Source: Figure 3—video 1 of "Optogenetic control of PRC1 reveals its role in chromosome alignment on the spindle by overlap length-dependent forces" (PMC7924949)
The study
In human cells in metaphase, the authors use blue light to pull PRC1, which crosslinks antiparallel microtubules in the bundles linking sister kinetochore fibers (bridging fibers), off the spindle to the cell membrane, and test what this does to the spindle and chromosomes.

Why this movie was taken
To follow growing microtubule ends. U2OS cells, endogenous PRC1 depleted by siRNA, held in metaphase with MG-132. 2xGFP-EB3 (gray) marks growing plus ends; mCherry-CENP-A (kinetochores) and red-tagged opto-PRC1 are both magenta. Top: control, opto-PRC1 without the membrane anchor iLID-CAAX, so light cannot relocate it. Bottom: opto cell, with the anchor. Left: merge; right: GFP only. Both had 10 min of the PRC1-removal imaging protocol before time 0; blue light stays on ("Light"). Single central plane, spinning disk, one frame per 1.5 s, clock 0 to 207 s. Scale bar 2 µm.

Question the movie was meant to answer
How do EB3-marked microtubule ends move within the spindle, and does this differ between the control and the opto cell?

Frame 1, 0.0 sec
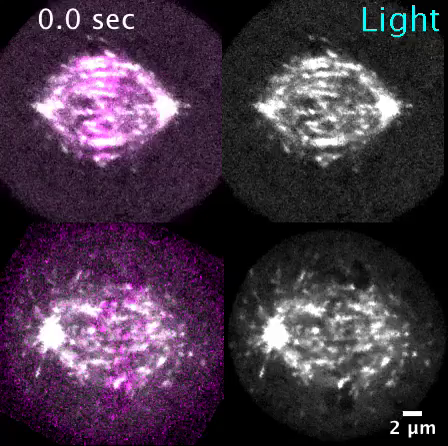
Both cells hold a metaphase spindle. Microtubules grow outward from two poles, some ending at kinetochores as k-fibers, others passing between sister kinetochores and overlapping with microtubules from the opposite pole as bridging fibers, where PRC1 crosslinks them. EB3 binds the fresh cap of a growing plus end, so each comet reports polymerization. A comet that runs past the kinetochores into the other half-spindle probably belongs to a bridging fiber, while one that stops at a kinetochore probably belongs to a k-fiber. MG-132 blocks degradation of securin and cyclin B, keeping the cells from entering anaphase. The test is whether plus ends behave differently once PRC1 is taken off the bridges.

After ten minutes of the removal protocol, the control spindle still carries opto-PRC1 on bundles across its middle, with EB3 in long, nearly continuous streaks arching between two focused poles. In the opto cell, the red signal is mostly diffuse, with patches around the equator that probably include kinetochores, consistent with PRC1 having left the bundles. Its EB3 forms shorter, separate comets, and astral ends radiate from the one bright pole; the other pole probably lies outside this plane. Plus ends are therefore still growing without bundled PRC1, but a single frame cannot give their direction or speed.

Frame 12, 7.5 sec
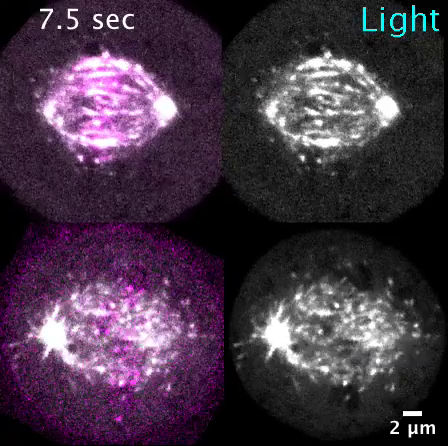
Both spindles keep their overall shape while the plus ends inside them turn over within seconds. EB3 binds only the newest few hundred nanometres of lattice, so its pattern changes as tips advance, stop or leave the plane. The clearest example is an astral microtubule in the opto cell: its comet moves roughly 1 µm farther from the bright pole in about 3 s, then vanishes by 4.5 s, either because growth stopped or because it left the plane. Other short ends now radiate from that pole, so outward growth there persists.

In the control, EB3 streaks still follow the opto-PRC1 bundles across the spindle middle, although individual streaks change. In the opto cell, opto-PRC1 remains off the bundles and EB3 looks more punctate. Brighter EB3 toward the far half-spindle probably reflects the hidden pole approaching focus; tilt could also make comets look rounder. Interior comets are too crowded here to compare speeds or paths.

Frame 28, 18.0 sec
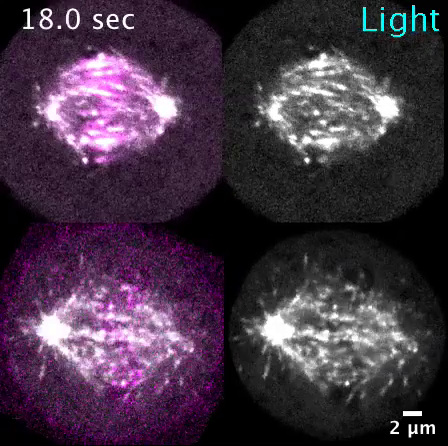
The opto cell's spindle now shows axial order that was hidden at 7.5 s. From about 13.5 s, EB3 signal lines up along the pole-to-pole axis, and by 18 s streaks run from the bright pole through the equator while the far half-spindle tapers. This reorganization is probably the tilted spindle rocking into the plane, so the punctate look noted earlier was at least partly a matter of viewing angle and cannot be credited to PRC1 loss. Growing ends therefore still populate tracks across the equator without visible bundled opto-PRC1. These could be residual bridging fibers or k-fibers lined up end to end; in other work, PRC1 depletion thins bridges without abolishing them.

Slanted comets outside the far half-spindle point back toward the hidden pole, consistent with its astral array.

The control keeps opto-PRC1 on its bundles, though its EB3 streaks are rearranged and more broken near one pole, as expected from tip turnover and slight focus changes. Crossing comets still cannot be followed well enough to compare speeds.

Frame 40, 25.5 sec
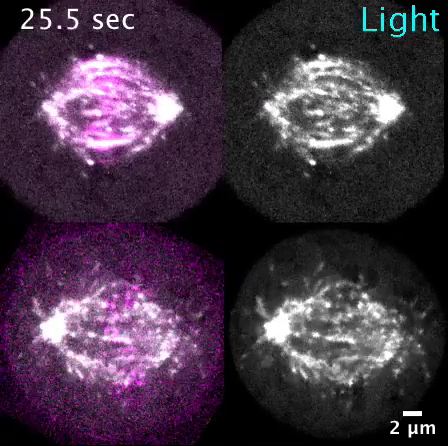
Growing ends keep turning over in both spindles, and the opto cell gives the clearest view of one doing so outside the spindle. An astral comet well above the spindle moves about 1.5 µm toward the cell periphery between 18 and 22.5 s, roughly 0.3-0.4 µm/s, then fades by 24 s. Astral growth therefore remains robust with opto-PRC1 removed, as expected if PRC1 acts mainly on antiparallel overlaps.

The taper of the opto cell's far half-spindle gives way to a broad, rounded end while the near pole stays bright, so the hidden pole has probably rocked out of plane again rather than unfocused. Near the spindle axis, EB3 still forms a streak across the equator, so this growth track outlasts the shape change; the streak cannot say whether it is bridging fiber or k-fiber.

In the control, EB3 now fills a long, nearly continuous arc along one outer opto-PRC1 bundle, probably several tips growing in the same bundle.

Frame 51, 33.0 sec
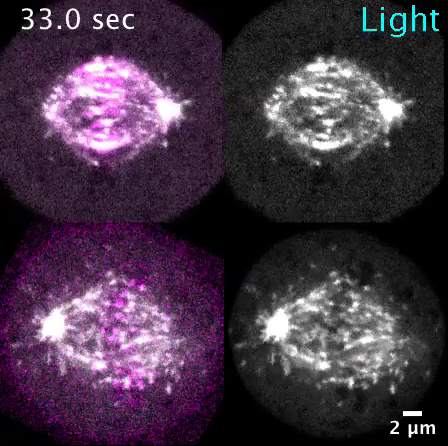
Growing ends in the opto cell still advance away from the in-focus pole without bundled opto-PRC1. Along the upper spindle flank, an EB3 streak pushes obliquely outward near the equator, its tip shifting about 2 µm over 6 s, a rate similar to the earlier astral comet, assuming it is the same tip throughout. On the lower flank, the front of another bright stretch creeps toward the equator, probably one or more tips growing in a bundle.

The near-axis streak fades by 28.5 s, so the growth track I called persistent was short-lived in this plane. Another appears in the far half-spindle by 33 s; its polarity is unclear. That half briefly tapers at 28.5 s and then broadens again, which supports rocking rather than a lasting loss of pole focus.

In the control, EB3 streaks still coincide with opto-PRC1 bundles across the middle and the lower arc persists, although one pole has become broad and punctate, probably from a focus change.

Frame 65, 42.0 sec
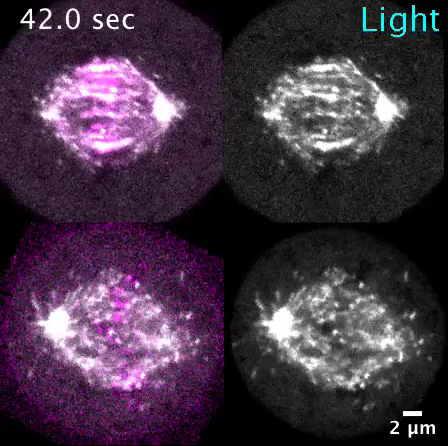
Plus-end growth in the opto cell stays vigorous while its interior tracks keep changing. The far-half streak seen at 33 s is gone by 36 s, so I still cannot assign its polarity. Along the lower flank, EB3 builds a nearly continuous arc from the in-focus pole toward the equator by 39-40.5 s, probably several staggered tips in outer bundles. By 42 s the arc is patchier again. An astral comet beside that pole lengthens and separates outward between 40.5 and 42 s. Below the equator, another moves away from the spindle by roughly 1 µm in 3 s from 37.5 s, matching earlier astral growth. Opto-PRC1 has not returned to bundles; magenta spots along the equator are probably mostly kinetochores.

In the control, the broad pole sharpens again, supporting a focus change. EB3 now lies in parallel streaks through the opto-PRC1 bundles, where growing ends and overlaps coincide, and a straight streak appears along the upper flank at the bright pole. The clearer order in the control fits PRC1-bundled bridges, but the opto spindle's tilt still confounds that comparison.

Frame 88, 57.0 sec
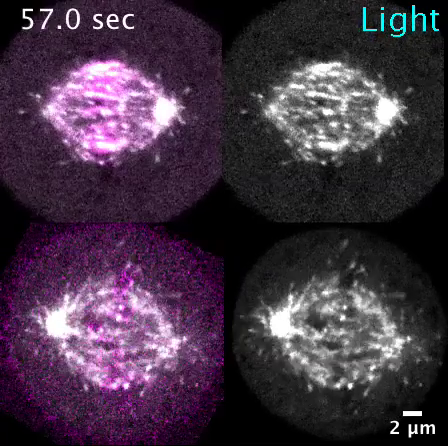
Plus ends keep renewing in both spindles, and the contrast in order I drew at 42 s weakens. In the control, the straight upper-flank streak is gone by 43.5 s. EB3 then outlines long curved bundles around 49.5-51 s before breaking into shorter axial streaks by 57 s, while opto-PRC1 stays on the bundles. PRC1 therefore holds the overlaps while the tips within them come and go. Comets now also project beyond both control poles, so astral growth is not peculiar to the opto cell.

In the opto cell, growing ends fan from the in-focus pole along the upper flank. A streak brightens on the far half's upper flank at 51-54 s, then becomes diffuse; its polarity is unresolved. By 57 s the far half tapers again, probably more rocking, and short axial streaks cross its interior without visible bundled opto-PRC1. These tracks may be thinned bridges or k-fibers. Above the equator, astral ends reach farther outward between 54 and 57 s, although crowding prevents a reliable speed.

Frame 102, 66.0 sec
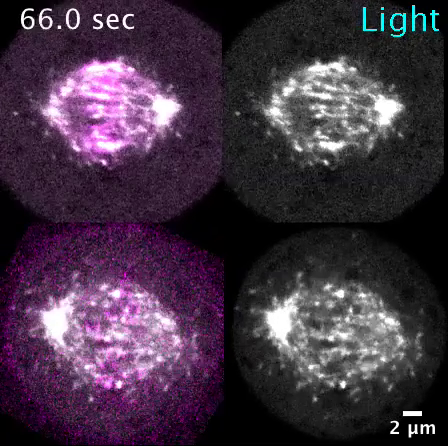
Growing astral ends in the control now allow a rough rate comparison. One beside the bright pole moves away from the spindle by about 1.5-2 µm between 57 and 61.5 s, then disappears by 63 s. Its rate, near 0.4 µm/s, resembles the opto cell's earlier astral comets, so PRC1 removal has no obvious effect on astral growth in these few examples.

In the opto cell, the far half tapers through 60 s, then becomes broad and punctate, with comets scattered beyond it by 64.5 s, consistent with the pole leaving focus again. Two bright EB3 spots at the upper and lower edges of the equator stay nearly in place for several seconds while neighbouring tips change. They could be slowly polymerizing k-fiber ends at kinetochores, or tips growing along the viewing axis.

In the control, EB3 remains strong along the lower opto-PRC1 bundle and forms long parallel interior streaks again by 64.5-66 s, so growing tips keep repopulating the PRC1-marked bundles.

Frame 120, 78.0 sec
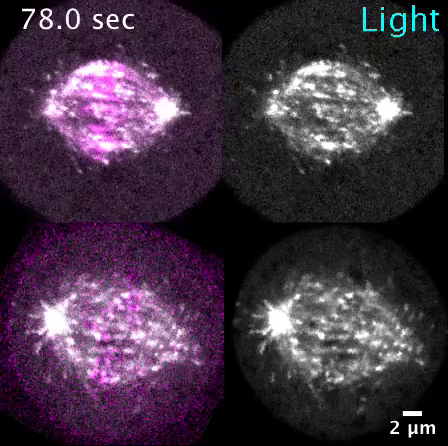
The astral array at the opto cell's in-focus pole becomes much clearer, with separate growing ends emerging around its outer side by 75-78 s. A short spike is visible there by 72 s, and by 78 s several rays form a star. New microtubules may be growing out together, or the centrosome may have moved closer to the focal plane. The far half tapers again from about 72 s and holds that shape, but its tip contains scattered comets rather than a bright pole, so the pole probably remains out of plane.

Inside the opto spindle, tips line up in short axial rows through the equator without bundled opto-PRC1. The lower bright equatorial spot fades by about 70 s, after roughly 20 s in which it crept only about 1.7 µm toward the in-focus pole (under 0.1 µm/s); the upper one can be seen several seconds longer. Both are slower and longer-lived than astral comets, which favours k-fiber ends at kinetochores over tips growing along the viewing axis.

In the control, EB3 fills an arc along the upper opto-PRC1 bundle by 78 s, and astral ends project beyond both poles. Interior tips are still too crowded to compare their speeds.

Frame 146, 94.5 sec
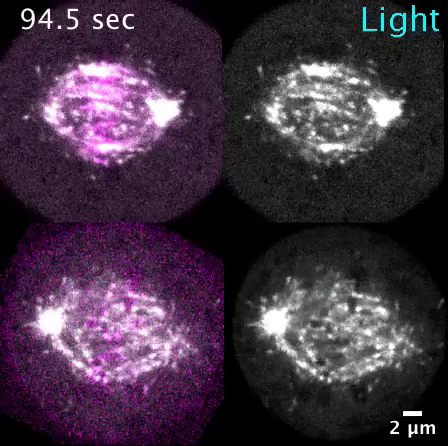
Growing ends repopulate the outer bundles of the opto spindle without opto-PRC1 returning to them. A streak on the lower flank near the in-focus pole is clear at 85.5 s and breaks up by 88.5 s. By 94.5 s EB3 lines nearly the whole lower flank, while two short axial rows appear in the upper far half. This resembles the arc at 39-42 s, so these tracks probably persist while their tips turn over, although tilt may also bring them into view.

The astral star thins by 85.5 s, so it was transient. A thin, straight astral streak about 2-3 µm long points away from the lower flank at 91.5 s and is gone by 94.5 s. It is longer than a typical EB3 comet, perhaps because EB3 also faintly labels the lattice.

In the control, opto-PRC1 stays on bundles and EB3 traces a long lower arc at 88.5 s. Part of the interior then turns punctate, so punctate EB3 alone does not indicate PRC1 loss.

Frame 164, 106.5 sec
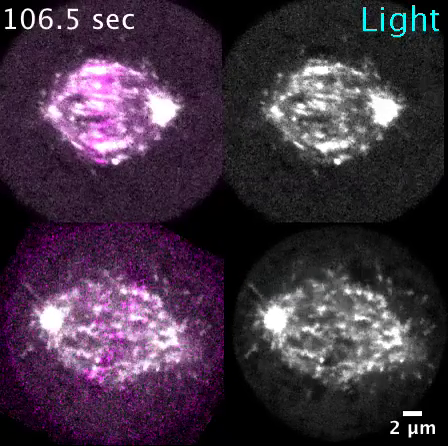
Growing tips occupy the opto spindle's lower outer bundles for about 9 s before the pattern breaks up. EB3 outlines that flank from 94.5 to 103.5 s, although its bright segments shift, and by 106.5 s short, wavy interior rows are more prominent. Staggered growth along the same bundles probably sustains the outline longer than any single comet, while tilt may contribute to its loss. Opto-PRC1 still shows no bundled pattern.

EB3 builds up at the far end from about 102 s and forms a bright patch by 106.5 s. The hidden pole may be nearing focus, or tips may be gathering there; comets scattered beyond it fit astral growth. A new straight astral streak projects from the near pole at 106.5 s.

In the control, EB3 continues to change along opto-PRC1 bundles, and a thin astral streak extends beyond the bright pole at 100.5 s. A bright spot on the lower edge stays nearly still from about 100.5 to 106.5 s, so slow-moving EB3 spots like those noted earlier are not peculiar to PRC1 removal.

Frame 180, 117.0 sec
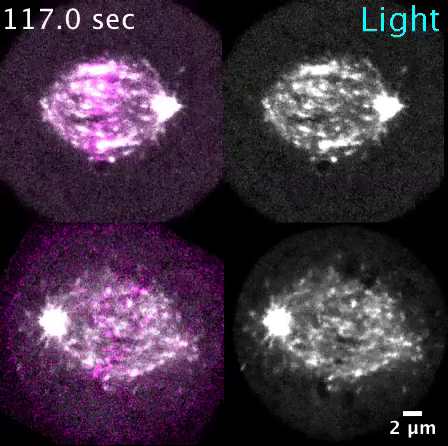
Growing ends in the opto cell now run along the lower flank of the far half-spindle, from the hidden pole's end toward the equator, still without bundled opto-PRC1. The bright far-end patch breaks into scattered puncta by 109.5 s, so it was not a settled pole. At 111-112.5 s EB3 instead converges on a pointed tip, with a streak along the lower flank leading to it; the point softens by 114 s, and by 117 s EB3 lines much of that flank. The pattern along this flank shifts toward the equator at roughly 0.2 µm/s, as expected if these plus ends grow away from the hidden pole. Outer bundles there probably still focus toward that pole, with tilt deciding how much is visible.

At the near pole, the single long astral streak gives way to several short rays by 111 s, which form a star at 117 s, so astral growth is renewed repeatedly.

In the control, the dimmer pole loses its compact focus by 117 s while EB3 forms a longer streak low in the spindle. Opto-PRC1 still marks the bundles, so this pole change probably reflects focus rather than lost crosslinking.

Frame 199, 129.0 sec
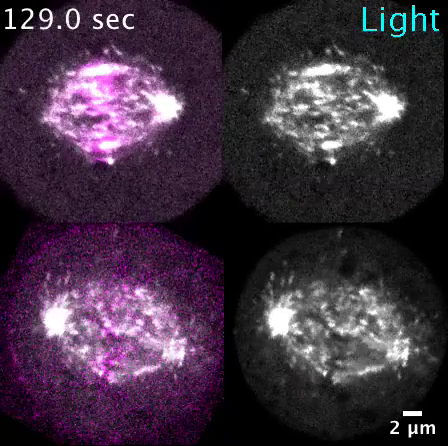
The opto spindle's hidden pole probably comes closer to focus, showing that its outer bundles still converge without bundled opto-PRC1. By 129 s a compact cluster of EB3 puncta marks the far end, and two tracks lead to it, one along the lower flank and one running obliquely inside, with an EB3-poor gap between them. The equatorial end of the lower track advances roughly 2 µm between 120 and 126 s (about 0.2-0.3 µm/s), so tips there grow from the far pole toward the equator; the oblique track's polarity remains unresolved. The gap may be space between bundles exposed by the tilt; this late, single view cannot show bundles separating.

At the near pole, the astral star lengthens into rays by 121.5 s. Separate comets then lie farther out, and by 129 s several run roughly parallel above the pole, as expected when successive microtubules grow from one centrosome.

In the control, EB3 arcs along the upper opto-PRC1 bundle by 124.5 s and concentrates in a streak there by 129 s. A spot at the lower edge barely moves for 12 s, whereas an astral tip could travel about 5 µm; it is probably a slow k-fiber end or an EB3 accumulation.

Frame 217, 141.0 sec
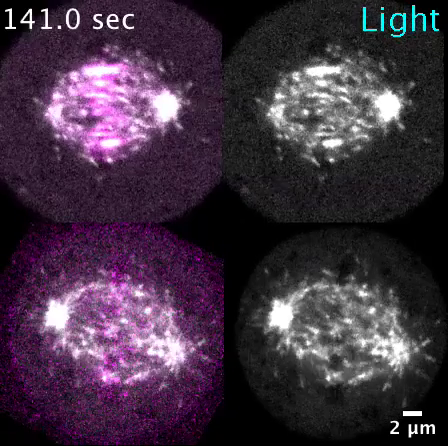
Both poles of the opto spindle now organize visible microtubule growth, so it stays bipolar without bundled opto-PRC1. The far pole blurs around 132 s, then sharpens by 136.5 s, and by 141 s several EB3 rays fan out beyond it. This supports my reading that it was out of focus rather than unfocused. The EB3-poor gap seen at 129 s narrows by 132 s and fills with puncta by 135 s, so it was no lasting bundle separation. As it closes, a broken track briefly links the equator to the far pole.

EB3 also builds an arc along the near pole's upper flank. Its visible front shifts about 3 µm between 138 and 141 s, too fast for one tip at the astral rate, so several staggered tips or tilt probably contribute.

In the control, the dim pole regains focus and astral comets surround both poles. Two bright EB3 streaks stay on opto-PRC1 bundles for 12 s, probably where successive tips occupy the overlaps.

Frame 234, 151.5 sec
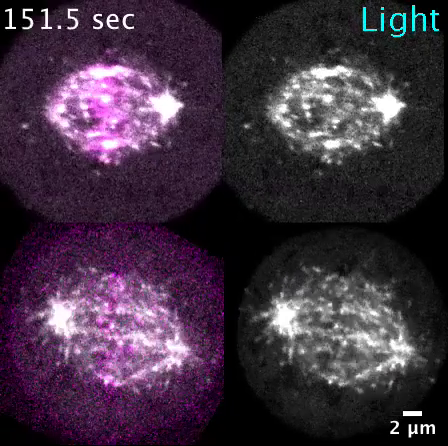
With both poles now near the focal plane, growing ends in the opto spindle trace long tracks without bundled opto-PRC1, and spindle tilt is less of a confounder. The near pole's upper arc breaks up by 142.5-144 s, so it was a brief run of tips. EB3 then outlines both flanks by 145.5-147 s, while an interior track joins the far pole and reaches toward the equator. By 150-151.5 s, wavy axial rows span much of the interior and a straight track runs from the lower equator to the far pole. Along the tracks from the far pole the EB3 pattern moves on balance toward the equator, so most tips there probably grow from that pole. The tracks could be k-fibers or residual bridges. Astral rays also renew around the near pole.

In the control, EB3 traces long, curved bundles converging on both poles at 145.5-147 s, then turns punctate by 151.5 s while opto-PRC1 remains. A ray projects from the dim pole at 147 s and fades by 150 s; a separate comet lies about 2.5 µm beyond the pole at 151.5 s, so this pole sends out more than one astral microtubule. Continuous tracks are therefore intermittent in both cells.

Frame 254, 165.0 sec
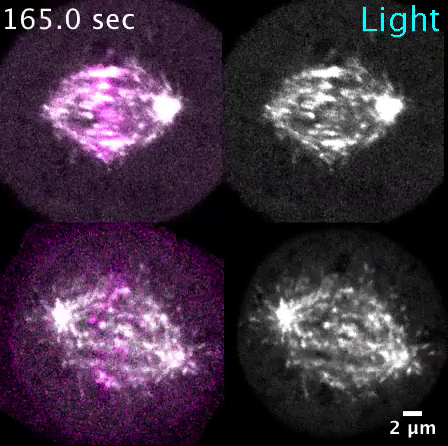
Both poles still drive microtubule growth in the opto cell, but growing ends there form only brief tracks. The straight lower track breaks up as EB3 outlines the lower flank almost from pole to pole at 156 s, then turns punctate by 157.5 s. At 160.5-162 s EB3 concentrates in a branched cluster between equator and far pole; by 165 s it has dispersed into puncta nearer the equator. This fits tips growing from the far pole, the direction in which EB3 in this half moves on balance, although individual comets in the cluster cannot be followed. Rays then fan along the near pole's upper flank.

A compact EB3 spot in the near half persists from about 153 to 165 s and drifts toward the near pole at only about 0.05-0.07 µm/s, far slower than astral comets. Red signal lies against its poleward side and is lacking on its equatorial side, so it probably marks a k-fiber end at a kinetochore. Sitting on the side away from the near pole, it could belong to a fiber from the far pole that lengthens as the chromosome moves.

In the control, punctate EB3 gives way to parallel streaks on opto-PRC1 bundles by 160.5-165 s, and outer bundles converge on both poles. Order therefore returns within seconds, through tip turnover or focus change, while the crosslinker stays bound.

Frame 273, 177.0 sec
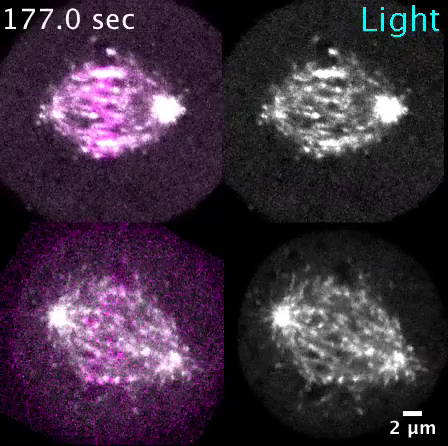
EB3 tracks fan inward from the opto spindle's near pole while the far pole stays focused, so bipolar organization persists without bundled opto-PRC1. At 166.5-169.5 s EB3 traces several axial tracks from the near pole toward the equator, with EB3-poor lanes between them, and a streak lines the upper flank near the far pole at 169.5 s. These tracks then break into a finer mesh by 175.5-177 s, so again they are short-lived. Motion along the fan is mixed, so tips from both poles may share it.

The slow EB3 spot in the near half is still there at 177 s, beside red puncta and creeping toward the near pole, which supports a kinetochore-bound k-fiber end rather than a free comet. A row of EB3 spots about 1-1.5 µm apart forms along the lower edge by 175.5 s, overlapping red signal; they may be k-fiber ends too, though residual opto-PRC1 cannot be excluded. Astral rays renew above the near pole, and comets appear below the lower flank by 177 s.

In the control, EB3 persists on the upper opto-PRC1 bundle for 12 s, probably through successive tips. A spot outside that flank brightens from about 172.5 s yet barely moves, unlike an astral comet growing in the plane; it may be a tip growing along the viewing axis.

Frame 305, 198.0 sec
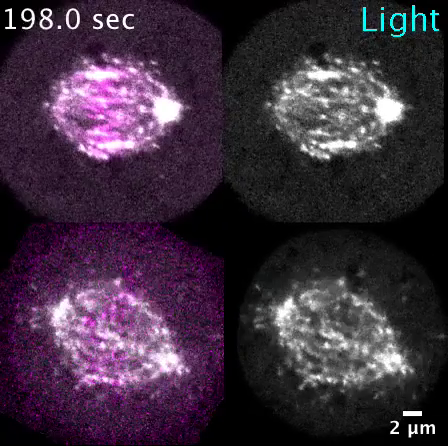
Both opto-cell poles focus microtubules at the same time, clearest at 187.5 s, without bundled opto-PRC1 returning. The far pole becomes compact by 184.5 s and sends a thin astral ray outward at 190.5 s, while the near pole renews its star at 187.5 s. By 195-198 s the near pole broadens and loses its rays, leaving separate comets beyond it. The spindle has probably tilted so that this pole now leaves focus; some loss of pole focusing cannot be excluded.

Inside, the slow EB3 spot in the near half stays visible until about 186-187.5 s, more than 30 s in all, so it is not a single free-growing tip. The mesh gives way to an oblique EB3 row from the equator toward the far pole by 195-198 s. The pattern along it shifts on balance away from the far pole; whether it is k-fiber or bridge remains unresolved.

In the control, tips keep populating the upper opto-PRC1 bundle, and the dim pole becomes blunt, again probably through focus. The spot outside that flank stays until about 190.5 s, too long for one tip growing along the viewing axis, as I had suggested; a lingering EB3 accumulation is likelier.

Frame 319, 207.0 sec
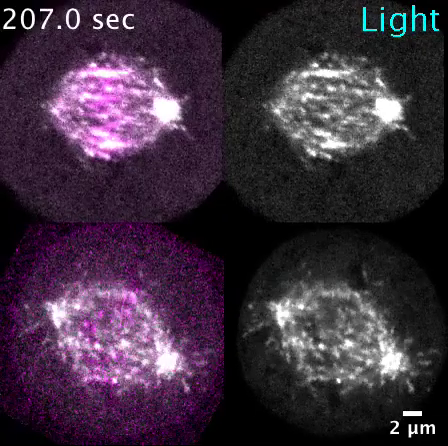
Both opto-cell poles still focus microtubules without bundled opto-PRC1. The near pole, blunt at 198 s, narrows to a point by 205.5 s and sends out astral rays by 207 s, favouring focus change over lost pole focusing. The far pole becomes compact from about 202.5 s, with rays beyond it. Inside, the oblique EB3 row lasts until about 202.5 s, then breaks into puncta by 207 s, while EB3 briefly outlines the upper flank around 204-205.5 s.

In the control, the dim pole also regains its point, supporting focus again, and rays leave the bright pole. Parallel EB3 streaks lie on opto-PRC1 bundles.

With all four poles visible, tilt explains less of the opto interior's disorder, which would fit weakened bridges. Yet one cell per condition, and punctate phases in both, leave this tentative. Growth direction is preserved: in the control, interior EB3 has moved on balance from each pole toward the equator, and in the opto cell it still does so from the far pole. Astral growth looks similar. Which tips are bridging and which end at kinetochores remains unresolved, so any effect of PRC1 removal on spindle growth needs tracked comets from more cells.

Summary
Microtubules grow from both poles into k-fibers, bridging fibers and astral arrays, and EB3 marks their growing tips. In the control, opto-PRC1 stays on bundles across the spindle middle throughout. Tips keep repopulating those bundles, as parallel streaks (42, 64.5-66, 160.5-165, 207 s) or long arcs (78, 145.5-147 s), with punctate phases between (part of the interior after 88.5 s; 151.5 s).

In the opto cell, bundled opto-PRC1 never reappears: the red signal stays punctate and does not rise at the spindle middle. Yet growth continues. Tips outline the flanks for seconds (39-40.5, 94.5-103.5, 156 s), form brief interior tracks, then break into puncta. Astral arrays renew repeatedly. One pole starts out of plane; both are visible by 141 s and at 207 s, about 13 µm apart, similar to the control. The spindle therefore stays bipolar without visible bundled PRC1. Residual bridges, k-fibers and other crosslinkers probably sustain it; in other work PRC1 depletion reduces bridging fibers but leaves some bridging microtubules [PMC9640188]. Neither cell enters anaphase, as expected with MG-132.

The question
Partly answered. Direction can be read. In the control, interior EB3 moves on balance from each pole toward the equator throughout. In the opto cell it does the same from the far pole throughout and from the near pole early on, so PRC1 loss does not reverse or stop growth. Late in the opto cell (141-207 s), EB3 at the equator still moves on balance past the plate, from the far pole toward the near pole. Some tips may therefore cross without bundled PRC1, although slow kinetochore-bound spots add to this.

Speeds show no clear difference. The clearest isolated astral comets move at about 0.4 µm/s in both cells (opto 18-22.5 s, control 57-61.5 s). Linking all outward-moving comets around the spindles gives lower medians, 0.21 µm/s in the opto cell and 0.17 µm/s in the control, probably lowered by tips leaving the plane. Tracks along the opto cell's flanks advance at roughly 0.2 µm/s, close to the 0.22 µm/s reported for bridging and k-fiber comets in U2OS cells with PRC1 present [PMC4728446]. Individual tips could not be followed across the equator often enough to separate bridges from k-fibers.

The visible difference is order: control streaks follow PRC1 bundles (0, 42, 207 s), while opto tracks are shorter and more mesh-like (42, 207 s). Tilt, punctate control phases and one cell per condition make a PRC1 effect tentative.

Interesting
1. EB3 stays bright near mid-spindle on the same upper and lower control bundles in every frame, although single tips last only seconds. Overlaps may gather or slow successive tips. The persistence is certain, the mechanism is not. Kymographs through PRC1 overlaps, with a check for red bleed-through, would test this.

2. The opto spindle's visible axis turns by roughly 15° between 18 and 207 s as its hidden pole comes into plane, while the control's hardly turns. Membrane-bound PRC1 might alter astral pulling, but ordinary spindle rocking is equally possible. Confidence in any PRC1 link is low. 3D pole tracking in many cells, including a membrane-recruited inert protein and dynein inhibition, would test it.

3. Some EB3 spots last 20-40 s and move at under 0.1 µm/s (opto equator, about 48-68 s; control lower edge, about 94-136 s; opto near half, about 153-187 s). The last drifts toward the near pole with red signal against its poleward side. It could be a k-fiber from the far pole lengthening at the trailing kinetochore of a moving chromosome. The slow motion is clear, the identity probable only. Tracking such spots with spectrally separate CENP-A, and washing in a microtubule-growth inhibitor, would test this.

